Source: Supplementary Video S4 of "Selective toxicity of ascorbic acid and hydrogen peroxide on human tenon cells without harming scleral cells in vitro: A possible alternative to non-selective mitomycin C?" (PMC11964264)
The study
After glaucoma filtration surgery, excessive wound healing by fibroblasts of the Tenon layer can block drainage. The authors grow primary human Tenon fibroblasts (TF) and scleral fibroblasts (SF) from trabeculectomy patients, expose them to candidate compounds or to mitomycin C, the drug in current use, and follow them by live-cell imaging.

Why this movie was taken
The Tenon layer lies directly on the sclera, so the two cell types were also tested together in one well. They were seeded apart in a two-chamber insert, TF left and SF right; the insert was removed and medium with 6 mM ascorbic acid was added. Four panels show the same field: phase contrast (PC, top left), Hoechst 33342 (blue, all nuclei, top right), propidium iodide (PI, red, nuclei of dead cells, bottom left) and Hoechst + PI merged (bottom right). 4X objective; the methods give 20-min intervals; the printed clock runs from 0 to 24 h. Scale bar 1000 µm.

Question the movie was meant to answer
What happens to each cell type, if anything, and when, during 24 h of ascorbic acid in shared medium?

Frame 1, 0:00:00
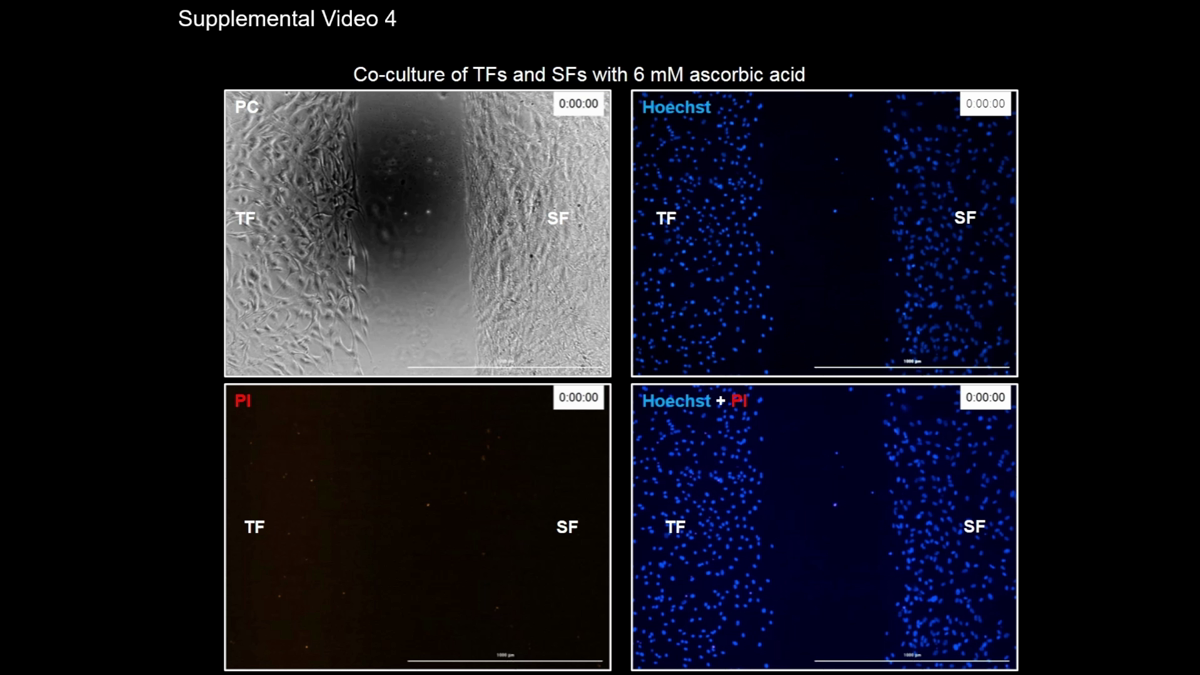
Two living fibroblast populations from the eye wall face each other across a cell-free strip about 0.6 mm wide, left by the insert. Tenon fibroblasts, the main scar-formers after filtration surgery, lie on one side as spindle-shaped cells with distinct outlines; scleral fibroblasts on the other form a flatter, finer-textured sheet with larger, dimmer nuclei. The two start at similar density, roughly 280 and 300 nuclei per mm². Fibroblasts released at such an edge normally spread, migrate into the space and divide.

At micromolar levels, ascorbate supports their collagen synthesis as a cofactor for prolyl hydroxylases. In cancer cell lines, millimolar ascorbate instead generates hydrogen peroxide outside the cells, with metal ions catalysing its oxidation, and resistance tracks catalase activity (PMC3404974). Because both populations share one medium at similar density, a divergent outcome would point to differences between the cells rather than the dose.

At time zero both populations are attached and almost entirely viable. Hoechst marks hundreds of nuclei on each side, while PI, which intact membranes exclude, marks only scattered specks. A few of these lie in the gap, one clearly Hoechst-positive too, so probably cells that died during seeding or insert removal. Neither front has yet advanced, and no ascorbate effect is visible.

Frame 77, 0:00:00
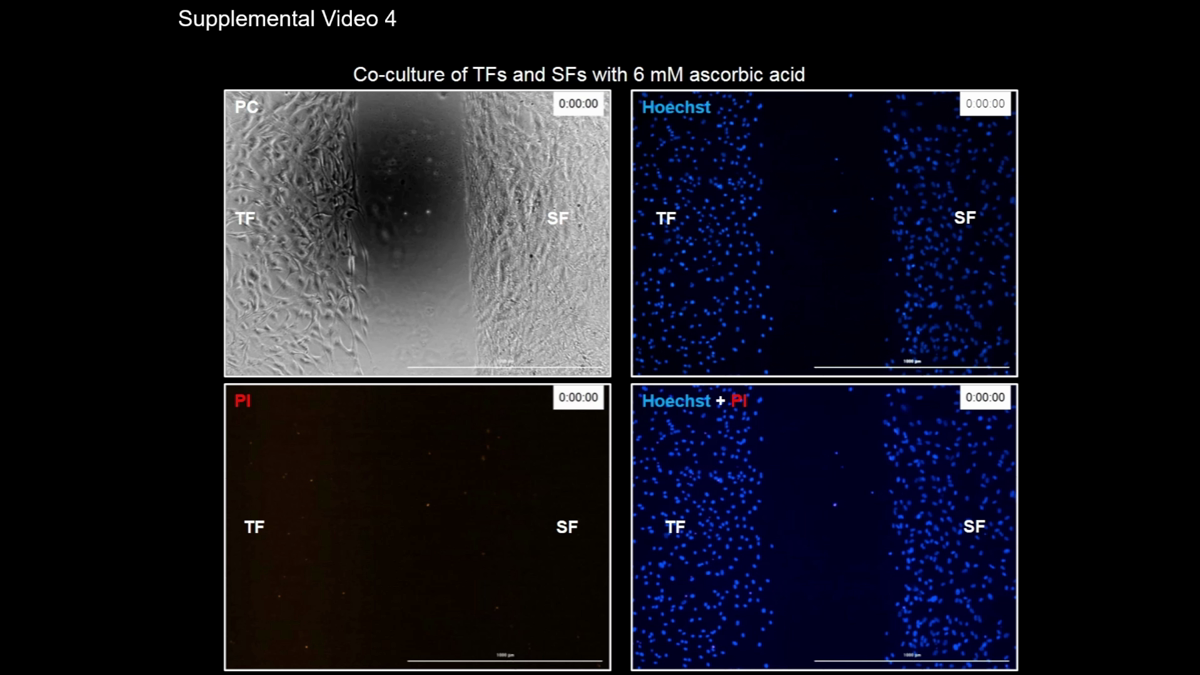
Neither fibroblast population has changed, because no experimental time has passed: the printed clock still reads 0:00:00, and every nucleus and cell outline sits where it was, so this is the opening time point held on screen. The stillness therefore says nothing about whether the cells tolerate 6 mM ascorbate.

It does fix the baseline for both sides. Tenon and scleral fibroblasts are spread and attached, their Hoechst-stained nuclei end at the original edges of the gap, and PI marks only the same few specks, so nearly all membranes are still intact. Any later rise in PI on one side can be read against this start. PI will probably lag behind the injury itself, since it enters only once the membrane fails; rounding or shrinkage in phase contrast may show damage earlier.

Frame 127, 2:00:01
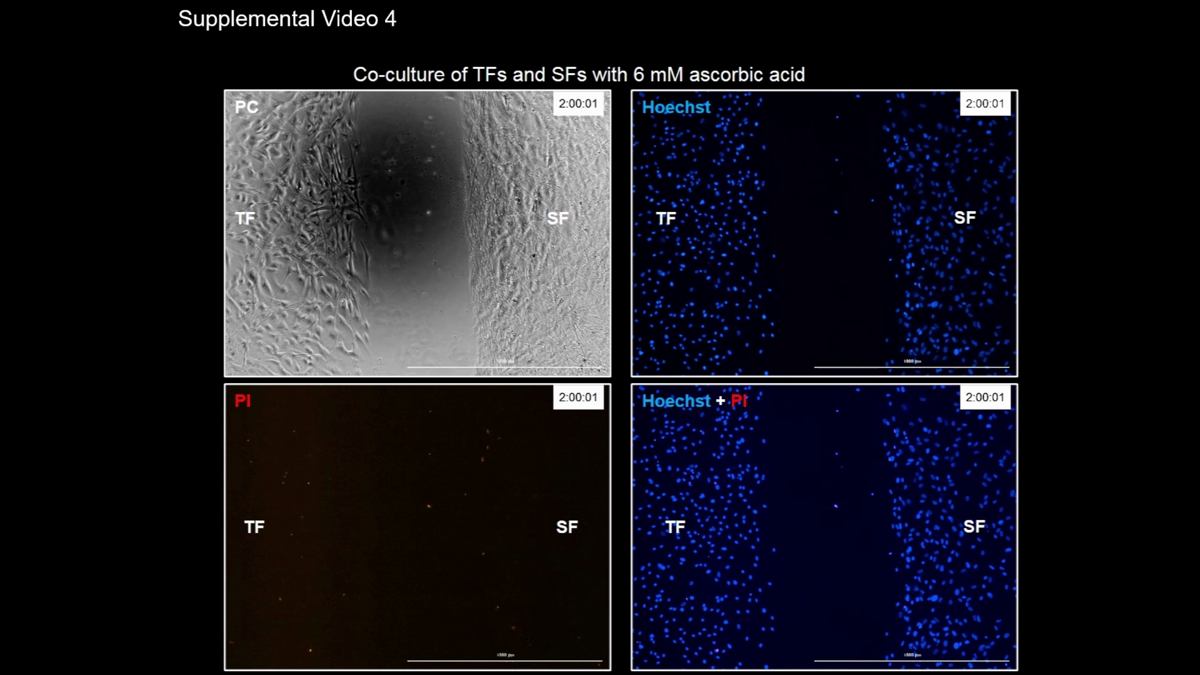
Both fibroblast populations keep intact membranes through the first two hours of 6 mM ascorbate, but the Tenon cells may be starting to change shape. In phase contrast their bodies look narrower and more sharply outlined, especially near the gap, with smoother spaces between them. This fits partial retraction and thickening of the cell body, possibly an early cytoskeletal response to oxidative stress. Ordinary reshaping at a freshly released edge, or a small focus shift, could look similar. The scleral sheet keeps its flat, dense texture.

PI still marks essentially the same scattered specks. A few are brighter, probably because nuclei that were already dead have taken up more dye, so there is no wave of death on either side. Hoechst-stained nuclei remain in place and neither front has clearly entered the gap. If peroxide is already forming, the cells are either still buffering it or carrying damage that has not yet ruptured their membranes.

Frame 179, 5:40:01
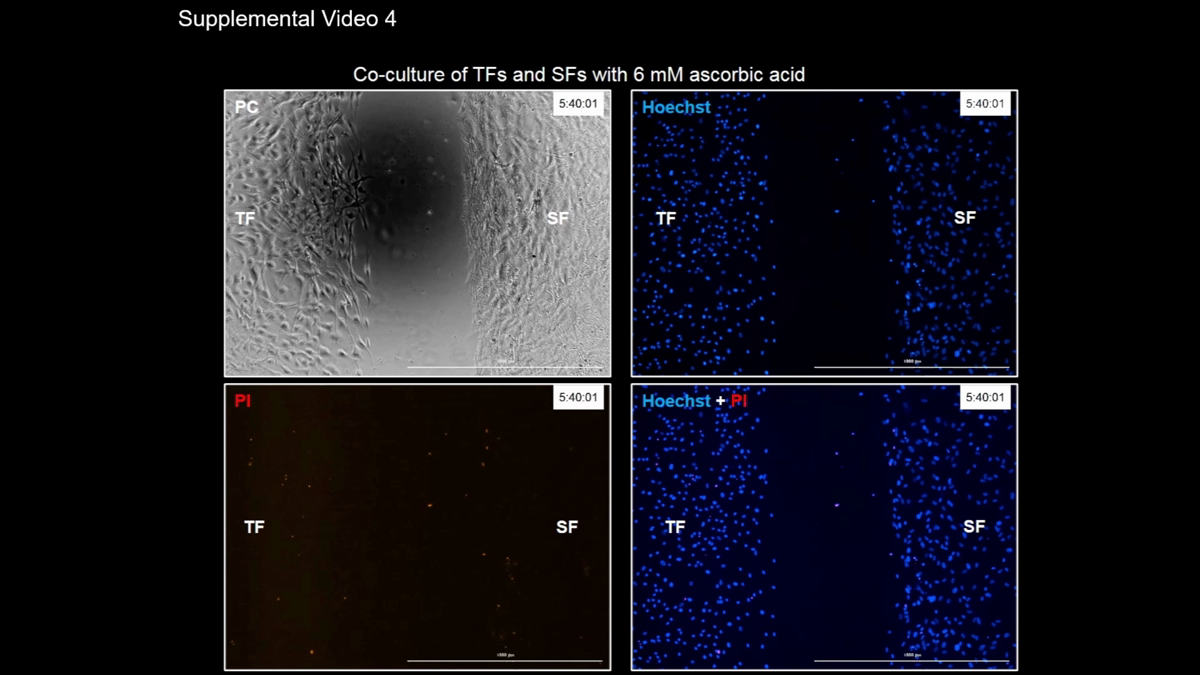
The Tenon fibroblasts are now clearly retracting while most of their membranes still hold. Their bodies have become thinner and darker, with wider bare spaces between them, and cells at the gap edge are left with tapering or branched processes. The progression since two hours makes a focus shift an unlikely sole cause. Pulling in while staying anchored suggests loss of spread adhesions and cytoskeletal collapse, probably from peroxide injury or energy depletion, although neither is measured here.

The scleral sheet stays largely continuous but is not untouched: its texture is coarser and more streaked, and near its gap edge a few small, compact Hoechst-stained nuclei lie close to new, faint PI specks. These are probably early deaths of isolated cells. Elsewhere PI has barely risen, including among the Tenon cells, so visible shape change is preceding membrane failure. Neither front has advanced, so migration into the gap is absent or very slow on both sides.

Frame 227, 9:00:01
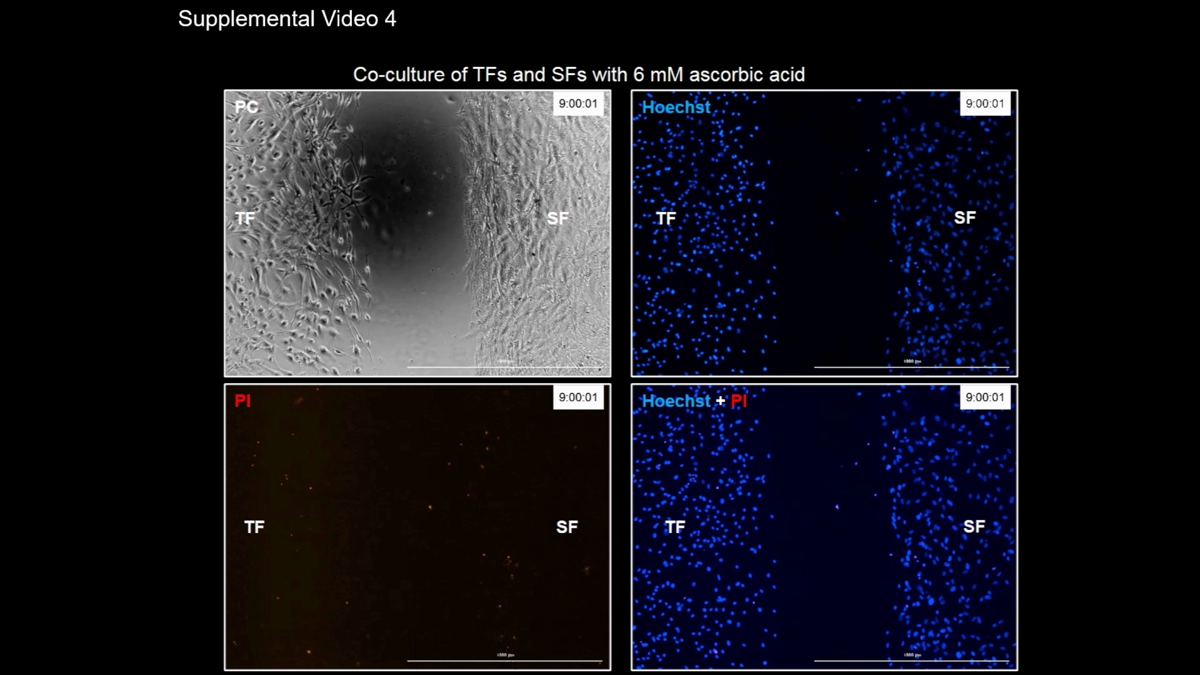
The Tenon fibroblasts have moved from retraction toward rounding and shrinkage, yet their membranes still exclude PI. In phase contrast many bodies away from the gap are now short, dark and isolated on bare substrate, and refractile rounded cells appear along the gap edge, some still tethered by thin processes. The change builds gradually across the whole population, which suggests a shared injury rather than scattered deaths.

Tenon nuclei have become somewhat brighter with Hoechst while scleral nuclei have not, but they have not measurably shrunk: the smaller size of Tenon nuclei was already there at time zero. The brightening may come from cells rounding up or taking in more dye, so it is weak evidence for chromatin condensation. Nuclei are not visibly lost, so the cells remain attached.

The scleral fibroblasts remain spread, elongated and mostly in contact, with only isolated PI-positive nuclei, and a few fine processes at one part of their edge begin to reach into the gap. With the medium shared and nuclear densities similar, the divergence probably reflects weaker peroxide defence in Tenon cells. The Tenon front has not advanced.

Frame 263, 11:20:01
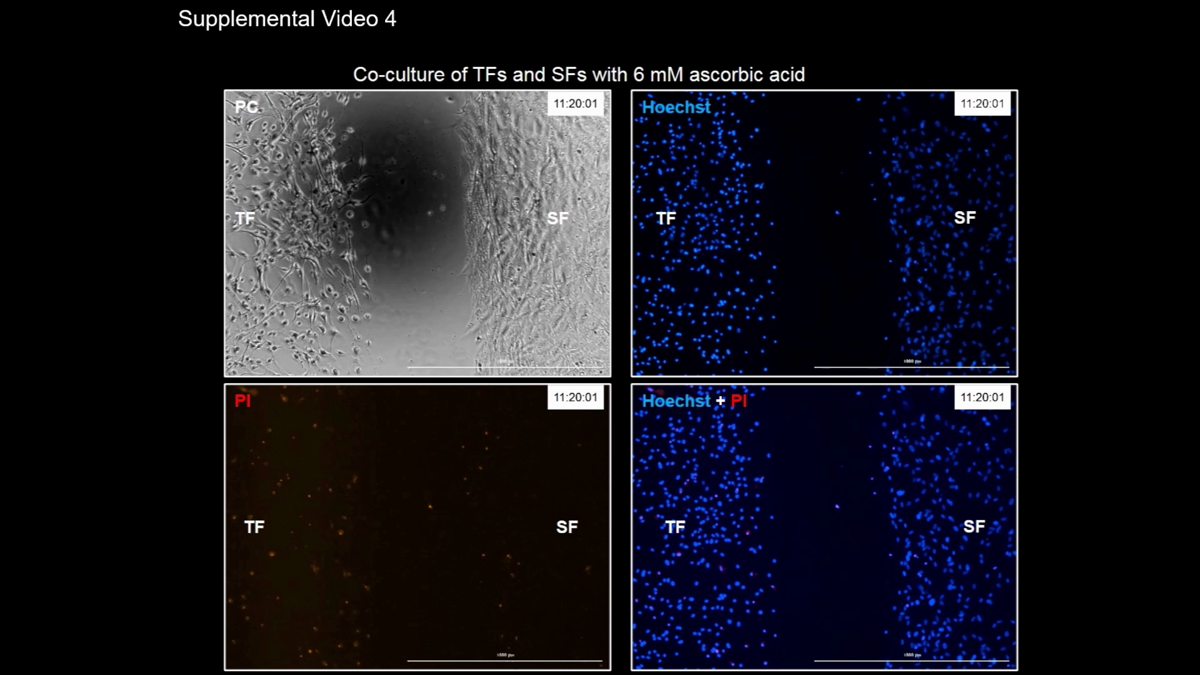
Tenon fibroblasts are beginning to lose membrane integrity, hours after their shape began to fail. New PI-positive nuclei accumulate gradually from about 10 h, scattered from the outer part of the population to the gap edge, and now make up roughly a fifth. Many are faint, and most Tenon nuclei still show Hoechst alone, so this is the start of permeabilisation, not yet mass death. Meanwhile more cell bodies have contracted into small rounded forms, with few spread cells left outside the crowded zone.

Slow, unsynchronised PI entry after prolonged shrinkage fits cells crossing a damage threshold one by one, probably as peroxide defences or ATP run out. PI cannot separate primary necrosis from late apoptosis. The Hoechst pattern barely changes, so dying cells remain attached.

The deaths are not evenly spread: about 40% of nuclei within some 75 µm of the gap are PI-positive, against about one in ten further in, so cells with few neighbours probably fail first. The scleral fibroblasts stay spread and in contact, with almost no new PI-positive nuclei, and a few of their processes extend further into the gap.

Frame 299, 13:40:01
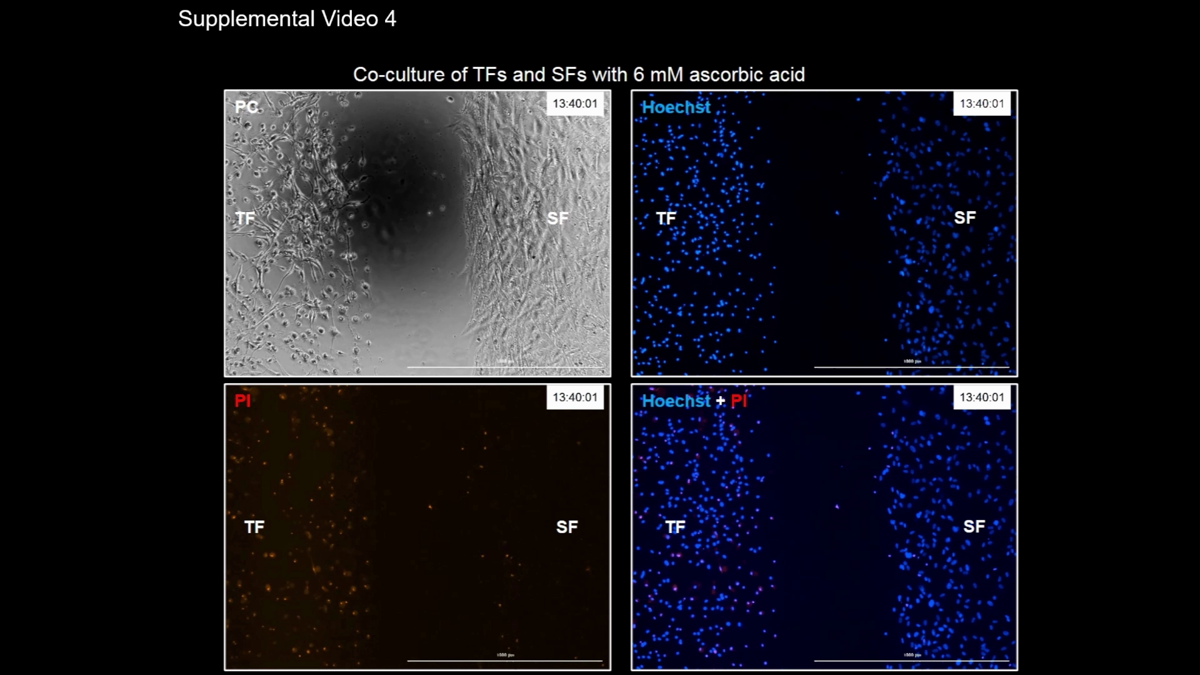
Membrane failure is now spreading through the Tenon fibroblasts, though most of their nuclei still exclude PI. PI-positive nuclei rise steadily from about a fifth to two fifths over these two hours, without a sudden burst, as expected if cells reach their damage limit at different times. Most still carry Hoechst, so dying cells largely remain attached. Nuclei that have admitted PI are visibly smaller than neighbours that still exclude it, so nuclear shrinkage accompanies membrane failure rather than clearly preceding it. More cells are short and rounded, and the remaining elongated ones lie mainly in the crowded zone.

About half the nuclei in the sparser Tenon region and two thirds near the gap edge are PI-positive, against about a quarter in the crowded zone. Neighbours may protect one another by jointly clearing peroxide, although that is a guess.

The scleral sheet remains spread and continuous with almost no new PI, and its few early PI-positive nuclei persist. Some scleral processes reach into the gap, while the Tenon edge does not advance.

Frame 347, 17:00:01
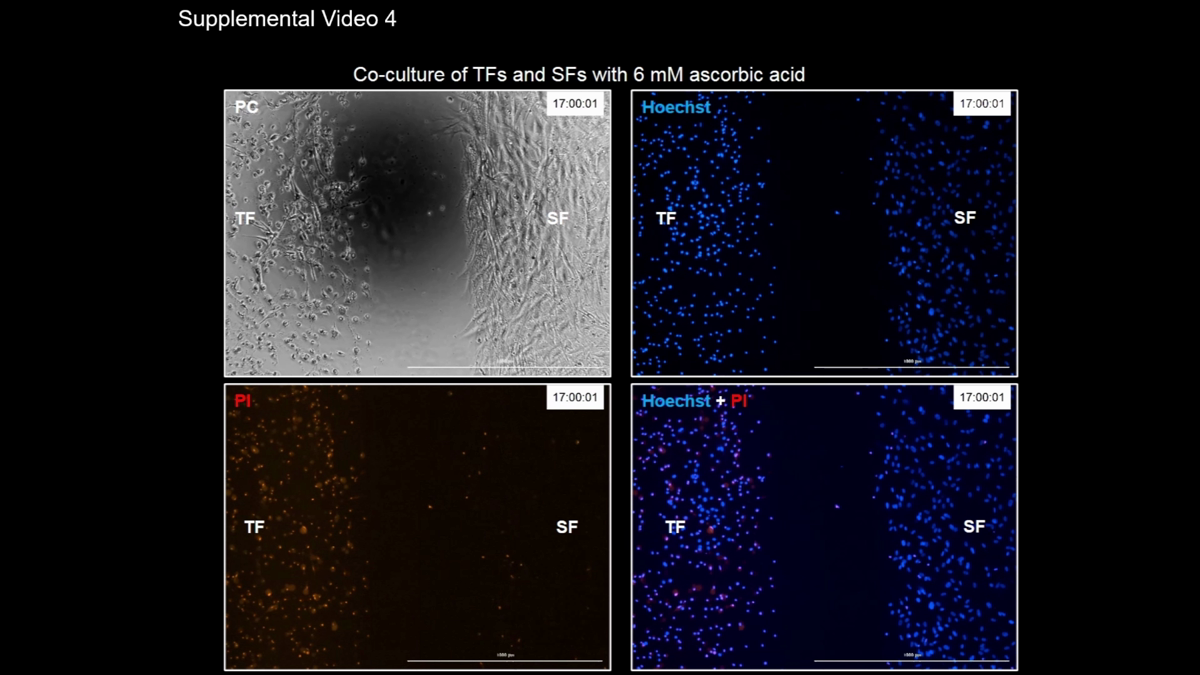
Tenon fibroblast death has become widespread: over these three hours PI entry spreads from about two fifths to about 85% of nuclei, including nearly all in the sparser areas and along the gap edge. Many cells in the crowded zone still exclude PI, so the spatial difference persists. This supports local protection, perhaps through shared peroxide clearance, although PI may simply lag there. Some dying cells carry a broad, diffuse PI patch beside the compact nucleus, probably swollen cell bodies or blisters in which the dye binds RNA. Tenon bodies are mostly small and rounded, and fade in phase contrast as if losing cytoplasm, yet their nuclei remain in place, so the dead cells have not detached in large numbers.

The scleral fibroblasts keep their membranes intact, with only the earlier few PI-positive nuclei, but their sheet is changing. Cells have become narrower, more sharply outlined and better aligned. Untreated scleral cells grown alone reshape in a similar way in the authors' companion movie, so this is probably ordinary reorganisation rather than stress. Scleral processes reach further into the gap, and a few leading nuclei have followed by roughly 25–40 µm since 11:20.

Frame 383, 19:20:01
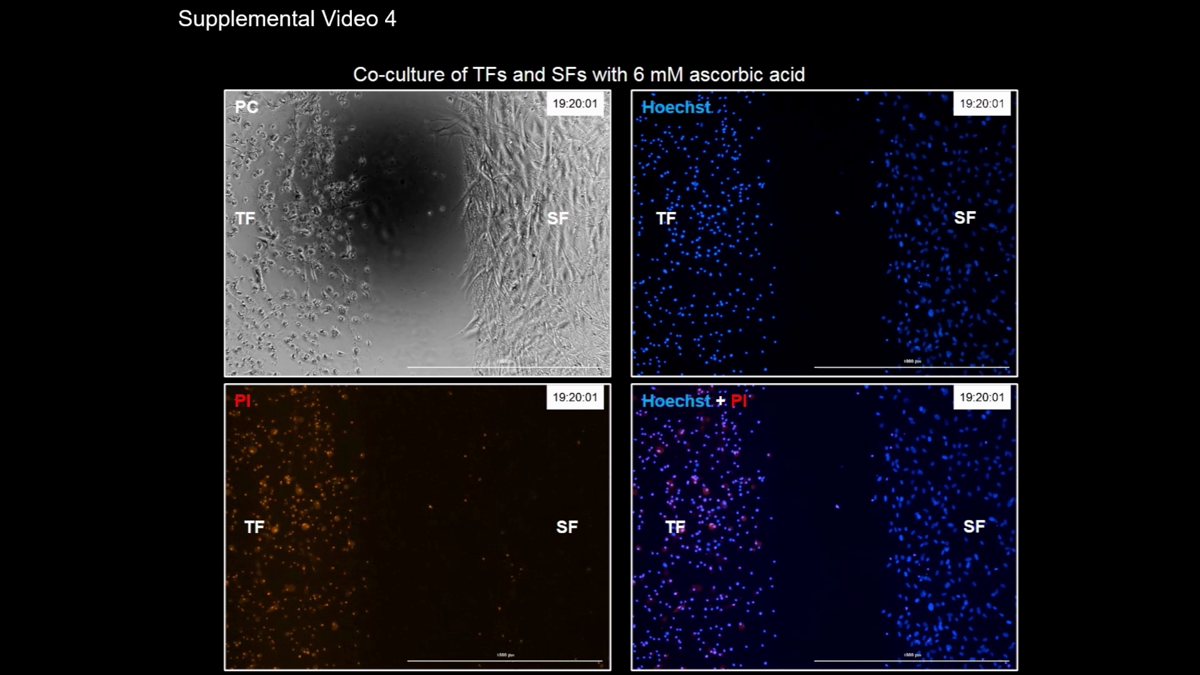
The last protected Tenon fibroblasts are now dying. Over about two hours the crowded zone, where many nuclei still excluded PI at 17 h, turns PI-positive almost throughout, so nearly every Tenon nucleus now carries both dyes. The elongated cells that remained there have collapsed into short, rounded bodies. Crowded cells therefore failed some two to three hours later than sparse ones but were not spared, as expected if neighbours share peroxide clearance until their defences or ATP run out, though neither is measured. Hoechst-stained nuclei stay in place, and Tenon nuclei have all but stopped moving, so most dead cells remain attached.

The scleral fibroblasts still exclude PI apart from the same few early deaths. Because even crowded Tenon cells died, and the two populations have similar overall density, an intrinsic difference in peroxide handling now looks more likely than density. The scleral cells remain narrow, attached and elongated, and their nuclei keep shifting within the sheet. Two at the front have crawled about 35 µm toward the gap in these two hours, so migration is continuing at a few places.

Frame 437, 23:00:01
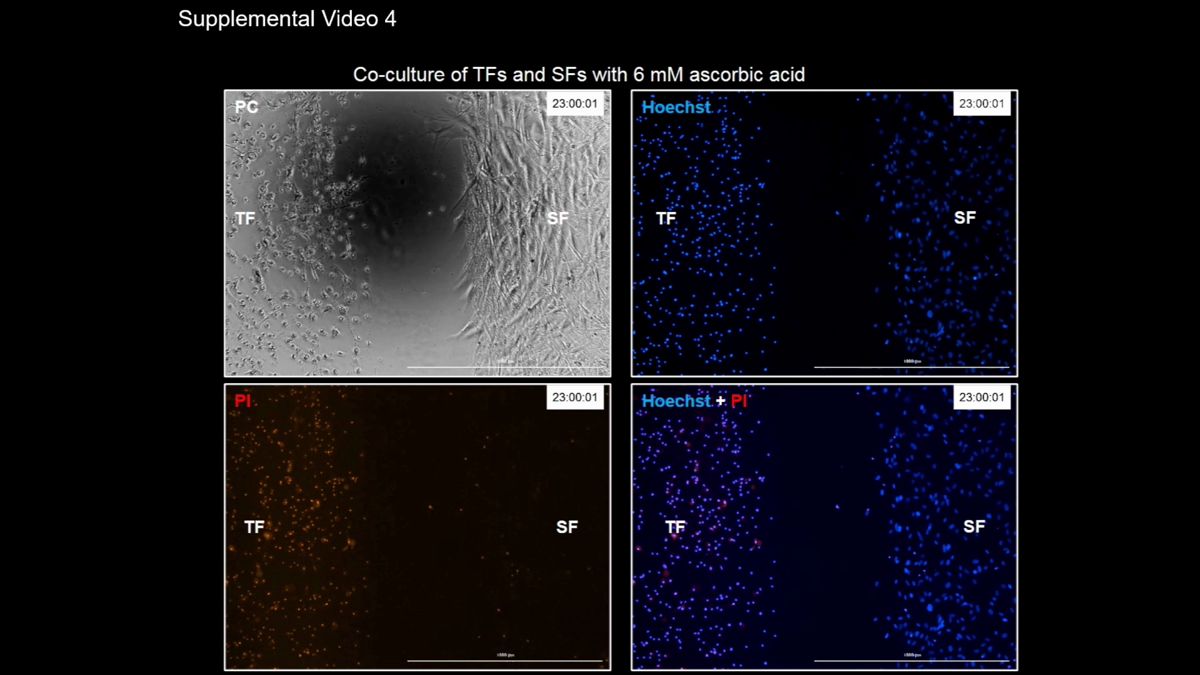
The scleral fibroblasts have outlived the Tenon population and continue a modest movement into the gap. Over these hours two leading nuclei crawl about 40 and 60 µm forward, the others near the edge 20 µm or less, and slender cell processes extend further from the front. Most of the sheet stays behind, so this is early migration, not closure. Crawling requires working actin, adhesions and ATP, so at least these edge cells are functional as well as impermeable to PI. Their narrow shape probably belongs to this polarised, aligned state.

The Tenon fibroblasts have reached an endpoint: their rounded bodies and small, PI-positive nuclei barely move, and no recovery is visible. PI looks somewhat dimmer, perhaps through bleaching, focus drift or DNA breakdown, but not recovery. Scleral nuclei remain almost free of new PI, as expected if these cells clear peroxide better or the medium's oxidant load has declined; neither is measured.

